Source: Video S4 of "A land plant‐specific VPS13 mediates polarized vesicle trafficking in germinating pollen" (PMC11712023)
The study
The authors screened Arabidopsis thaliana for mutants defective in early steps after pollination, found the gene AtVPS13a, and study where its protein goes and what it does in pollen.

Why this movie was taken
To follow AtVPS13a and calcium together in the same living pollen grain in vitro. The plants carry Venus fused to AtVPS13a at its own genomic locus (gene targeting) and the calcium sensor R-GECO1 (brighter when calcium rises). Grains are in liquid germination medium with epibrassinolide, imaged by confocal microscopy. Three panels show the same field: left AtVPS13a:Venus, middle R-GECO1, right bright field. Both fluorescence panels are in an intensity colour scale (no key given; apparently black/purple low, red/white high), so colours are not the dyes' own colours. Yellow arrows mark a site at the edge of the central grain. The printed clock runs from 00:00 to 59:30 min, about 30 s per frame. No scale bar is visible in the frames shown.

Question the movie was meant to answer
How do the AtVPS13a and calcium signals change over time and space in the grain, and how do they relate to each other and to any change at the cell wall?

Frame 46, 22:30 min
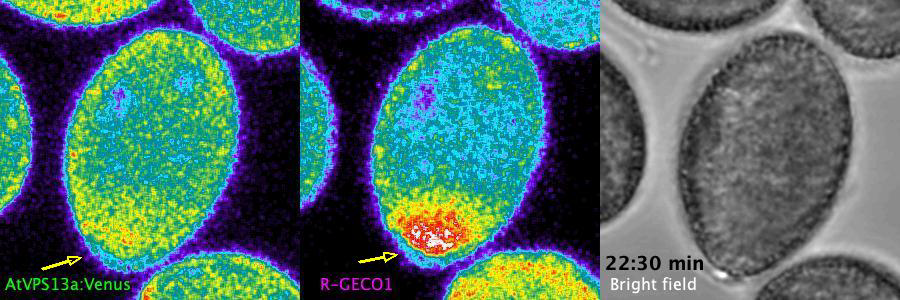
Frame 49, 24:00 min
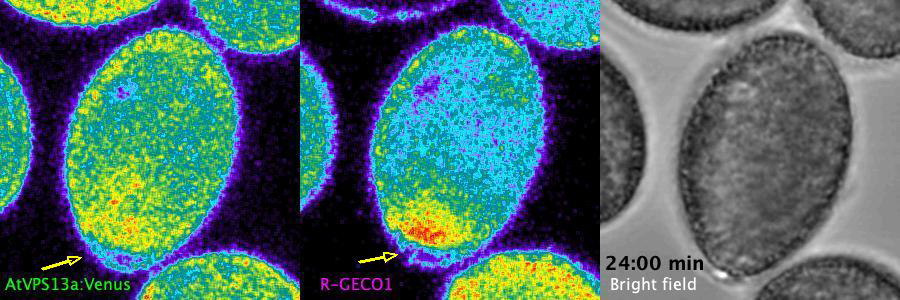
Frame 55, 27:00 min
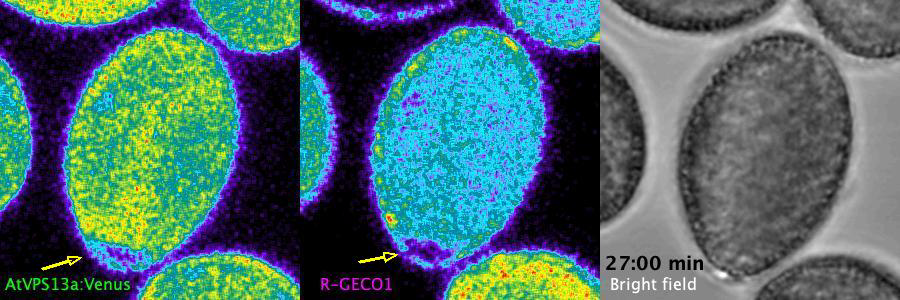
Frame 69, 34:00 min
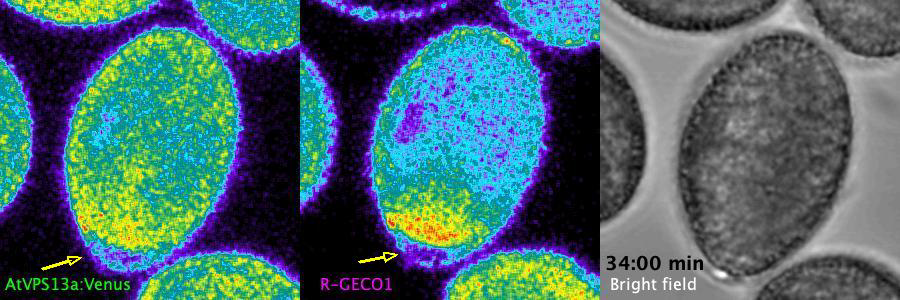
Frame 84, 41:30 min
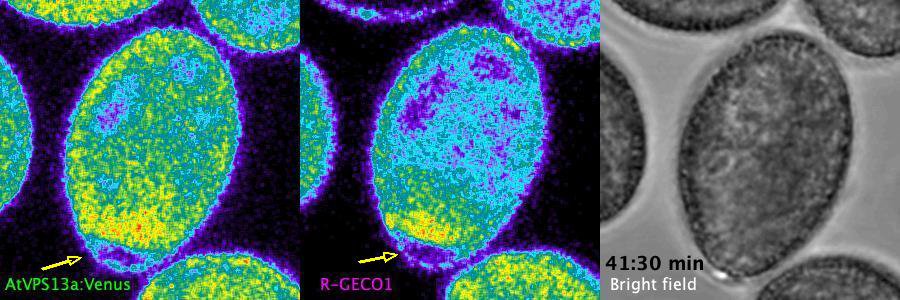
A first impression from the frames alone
The cap grows in ratchet-like steps, only when a prolonged calcium surge overlaps dense AtVPS13a, and not with every surge. Frames: the inner edge steps inward around 22:30-26:00, 41:00-43:00 and 56:00-58:30, each in a long or rebounding surge with AtVPS13a dense beneath it, and does not return between steps. The activity at 30:30-35:00 and the surge near 47:00-49:00 bring no clear lasting step. The brief first surge, the largest in R-GECO1 and with little AtVPS13a gain, brings none. Inference: the wall or secretory response may read how long calcium and AtVPS13a coincide rather than calcium amplitude, and each step is irreversible, as added wall would be. Three steps in one grain is suggestive only.

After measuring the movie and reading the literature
Pollen wall cap thickens and thins with calcium
In one pollen grain, the pale layer under the wall at the future germination site thickened in each of five late calcium waves and partly thinned again after each of the four that could be followed, so it did not grow in one-way steps.

What cannot be tested comes first: no wall stain, one usable grain, no calcium manipulation, no mutant with this sensor. What follows is movement and timing, not cause.

A pollen grain preparing to germinate lays down a plug of wall material where its tube will emerge. Here a pale layer opens between wall and cytoplasm at that pole. The first reader saw irreversible clicks, only when a long calcium surge overlaps dense AtVPS13a.

The growth is real; the ratchet is not. I inverted the colour scale and followed the layer's inner edge. In five of five surges after 20 min it advances (14.7, 2.1, 6.6, 2.2 and 4.5 pixels), and after four of four that could be followed it returns by 2-4 pixels, against noise of 0.4. Two of those four leave a lasting gain; in the two small ones the return cancels the advance, so stills show nothing. The surge at 0-1 min brings none. Both channels agree (r = 0.99), and side and outer edges are nearly still.

Edge velocity follows calcium: r = 0.83 after the first large step, higher with calcium half a minute ahead, and 0.59-0.94 within surges. Against this, six of 33 high-calcium frames still retreat, at surge beginnings, and before the layer forms there is no relation.

Duration predicts poorly: three surges near six minutes gave 14.7, 2.1 and 4.5 pixels. Calcium times AtVPS13a ranks the five advances very well, but integrated calcium nearly as well. AtVPS13a peaks 1.5 min or more after the edge's fastest movement, so peak density is not what starts it; yet it has begun to rise, and improves the prediction with calcium held fixed (partial r 0.55-0.59). A contribution remains open.

My reading, inferred, is that calcium-linked secretion thickens a soft deposit that is compacted, or loses membrane, as calcium falls. Water-driven withdrawal of the protoplast is a serious rival. This grain does not germinate within the hour, and another that does shows no such cap, so it may not be a normal step.

The authors report a 'spatial buildup' coinciding with the waves and plot intensities; Figs 4 and 7 add no depth measurement. Others show long calcium elevations and oscillating exocyst at this site. Left as new are the retreats and the velocity relation. Kymographs of the Fig. S10b grains, with a wall dye, and of atvps13a grains would decide it.

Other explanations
(a) Coincidence rule, growth needs calcium TIMES AtVPS13a (about 20%). For: the integrated product ranks 5 advances at rho 0.9-1.0; product against velocity r 0.90-0.92, calcium alone 0.82-0.83 (half, fixed and gradient edges; 0.96 against 0.83 for area) after 28 min; Venus partial r 0.55-0.59; early-surge Venus also ranks the advances (rho 0.8-1.0). Against: n = 5, post hoc; integrated calcium alone gives rho 0.7-0.9; Venus peaks after the fastest movement; the window lies beside the moving edge. At 0-1 min both signals are at their highest without a cap, but that surge is brief and starts before the movie.

(b) Duration rule (about 5%). Against: 6.0, 6.0, 5.5, 3.5 and 6.5 min give 14.7, 2.1, 6.6, 2.2 and 4.5 px (rho 0.1-0.4). Brevity may still explain 0-1 min.

(c) Water or turgor movement of the protoplast, not wall (about 25%; can coexist). For: 4 of 4 outward returns; dark vacuole-like areas appear late. Against: side edges at 125-165 degrees hardly move; two advances are largely kept.

(d) Display or focus artefact (about 5%). Against: several edge estimates and both channels agree, and side and outer edges are steady. Not fully excluded in one optical section.

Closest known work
Nearest: PMC11712023 (source, opened). Same: same movie; a buildup coincides with the calcium and AtVPS13a waves. Left as new: the retreat after each wave and the dependence of edge velocity on calcium.

PMC12043234 (opened by passages): R-GECO1 shows calcium elevations of several minutes before Arabidopsis germination, average 5.3 strong ones in wild type. Differs: no wall or cap measurement in the passages read.

PMC5225640 (opened by passages): SEC3A-GFP oscillates at the germination site, where callose, pectin and cellulose are deposited, not in sec3a. Differs: no calcium imaging or plaque kinetics in the passages read.

PMC4404733 (opened by passages): ARO1-labelled vesicle peaks 3-20 min before germination. Differs: no cap depth in the passages read.

PMC5371762 (opened by passages): in lily tubes secretion leads and calcium follows growth; the wall thickens as secretion recovers after growth inhibition. Differs: tubes, and the opposite order.

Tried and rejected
Drift, repeated frames and threshold choice do not explain the movement. The ratchet without return is rejected by 4 of 4 retreats, and surge duration as sole predictor by five surges. Whole-grain shrinkage or focus shift is made unlikely by the side and outer edges. The first angle scan was unreliable at the top and upper right, and the second at 175-195 degrees and partly at 90-96, because neighbours or dark areas crossed the threshold. Surge rankings failed through missing values in a check and were redone in a check. My earlier statement that AtVPS13a looks simply like a follower was narrowed after a check.

